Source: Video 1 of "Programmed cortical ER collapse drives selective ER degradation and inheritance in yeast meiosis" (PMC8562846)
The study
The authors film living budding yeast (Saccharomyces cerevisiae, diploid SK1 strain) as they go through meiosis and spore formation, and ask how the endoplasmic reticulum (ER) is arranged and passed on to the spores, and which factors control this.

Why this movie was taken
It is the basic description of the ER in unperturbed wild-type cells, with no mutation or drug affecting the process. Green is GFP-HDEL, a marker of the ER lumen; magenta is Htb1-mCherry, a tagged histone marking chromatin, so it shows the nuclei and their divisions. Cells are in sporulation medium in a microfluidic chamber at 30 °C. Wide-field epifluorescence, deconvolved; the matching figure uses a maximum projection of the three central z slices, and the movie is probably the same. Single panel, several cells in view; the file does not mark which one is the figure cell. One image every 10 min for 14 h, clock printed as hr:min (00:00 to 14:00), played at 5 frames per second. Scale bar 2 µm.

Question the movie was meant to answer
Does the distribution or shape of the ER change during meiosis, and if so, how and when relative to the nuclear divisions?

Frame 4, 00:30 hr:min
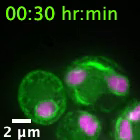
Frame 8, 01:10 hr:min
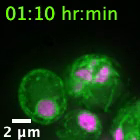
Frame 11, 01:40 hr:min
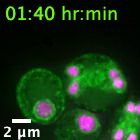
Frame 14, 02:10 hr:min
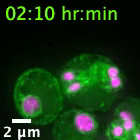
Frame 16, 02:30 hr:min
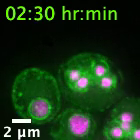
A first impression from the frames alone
Leftover mother ER may be a separate outer layer set aside before collapse. Seen: at 00:30-00:40 the thick GFP-HDEL band between the daughter nuclei lies inside the cell edge, with a thinner dotted rim outside it. At meiosis II the thick band becomes mesh near the nuclei. A thin rim stays at the outer position and is still there as segments at 14:00. Inference: cable ER may already be off the plasma membrane in meiosis I, while a second pool stays tethered and is left behind. The retained minority would then be fixed before collapse, not merely ER that failed to retract in time. The notes describe the bands and the remnant but do not link them as two layers. A band lying above or below the midplane would also look inset.

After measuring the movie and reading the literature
Yeast ER splits into two pools before collapse
In one spore-forming yeast cell a thick ER band lies inside a thin outer rim at the first nuclear division, and the paper already reports that the ER patches destined to stay behind are sorted out before the rest of the ER collapses.

Two tests the claim needs could not be run: whether band and rim exchange material, and whether the band is off the membrane in three dimensions. What follows is spatial evidence from single cells.

The first reader saw a thick ER band inside a thin outer rim at the first meiotic division, and inferred that the ER left in the mother cell is set aside before the bulk collapses.

The picture is real but brief. At 00:30 the band lies 1.0 µm inside the cell edge, against about 0.4 µm for cortical ER in one non-sporulating neighbour, and a separate outer peak is resolved on 15 of 32 rays. At 00:40 only 3 of 32 rays resolve it. The band then swings outward and bridges to the rim. Rim brightness falls, recovers and falls again. These are not two sealed layers, and it was not shown that the same rim lasts to 14:00.

Other movies help. In Video 2, one cell with the plasma membrane marked, the brightest ER lies 1.0-1.2 µm inside the membrane from 01:00 to 01:40, before collapse at about 02:10, and ER at the membrane drops by about 35-40% while ER beneath does not. Depth alone is weak evidence: before meiosis the same cell gives 0.68-1.03 µm. In Video 11, one cell, rim ER becomes confined to stretches rich in the tether Ist2, though colour bleed is not excluded and depth again does not separate cables from premeiotic ER. The Ist2 pattern at collapse matches 5 of 6 earlier frames, back to 150 min, and 4 of 5 later ones. Video 7 agrees in 7 of 10 comparisons, often narrowly.

Spatial sorting before collapse is therefore supported, and the paper says so itself: tether clustering begins hours ahead, and tether-containing domains stay while tether-free ones collapse. That membership is fixed is untested, and the bridging speaks against a strict form of it.

One detail goes beyond the text. The authors define cables as cortically localised and place detachment at anaphase II, yet Video 2 suggests that some ER leaves the membrane earlier. Projection remains a serious rival. The images combine three central slices of unknown spacing; a 1 µm inset would need a cable 2.2 µm off-centre in a sphere of 3.05 µm radius, unlikely but not excluded.

Verdict: two layers confirmed at one time point, persistence not shown, core interpretation already in the source paper. The timing detail rests on two cells.

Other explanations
1. Projection: an on-membrane cable off the midplane looks inset. About 35% as the whole explanation. For: three-slice maximum projections, widefield blur, z step not found (Table S4 unavailable; a check no hit). Against: in a sphere of 3.05 µm radius (V2) a 1.0 µm inset needs the cable 2.2 µm off-centre; the V2 membrane peak is sharp and ER at that peak is lost.
2. One dynamic pool moving to and from the membrane, with no set-aside layer. About 25% for the band and rim of this movie. For: bridging and non-monotonic rim brightness. Against: Ist2 patch positions persist (V11).
3. Rim is haze or blur, not retained ER. About 10%. For: often only a shoulder. Against: dotted segments; Tcb3-lumen overlap and EM islands in Fig. 2B, C.
4. Remnant is ER that failed to retract in time. About 10%. Against: tether clustering before collapse, and more cells without remnant in the 4x tether deletion. For: most 4x deletion cells still keep islands, so other causes remain.
5. Band is nuclear envelope. Excluded for frame 4, where the band spans the gap between two nuclei; it does contribute to depth in early frames.
6. In V11, green-to-red bleed or video chroma blur inflates HDEL under Ist2. Not excluded.

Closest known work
PMC8562846 (source, opened): same sorting before collapse and same retained islands; differs only in treating cables as cortical until anaphase II. That timing is all that is left as possibly new. PMC6711709 (King et al. 2019, opened by keyword only): other material sequestered and eliminated in meiosis; no ER layers in the passages returned. PMC3392263 (not opened, abstract only): Ist2 recruits ER domains to the plasma membrane and sets ER-membrane distance in yeast. Six searches returned no other paper on meiotic ER cable distance from the membrane.

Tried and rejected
A per-ray steepest-gradient edge jumped onto the band at several angles and was replaced by a smoothed threshold edge. Depth of the brightest angles was rejected as sole evidence, because V2 frames 1-4 and V11 frames 1-2 give similar depths before meiosis. V7 tracking is weak: hand-initialised ellipse, small margins, 3 of 10 comparisons with frame 11 fail. V3 and V20 were viewed, not quantified. The first V11 pattern test included the neighbour contact and clock text and was repeated without them. Pattern comparisons share frames and are not independent.

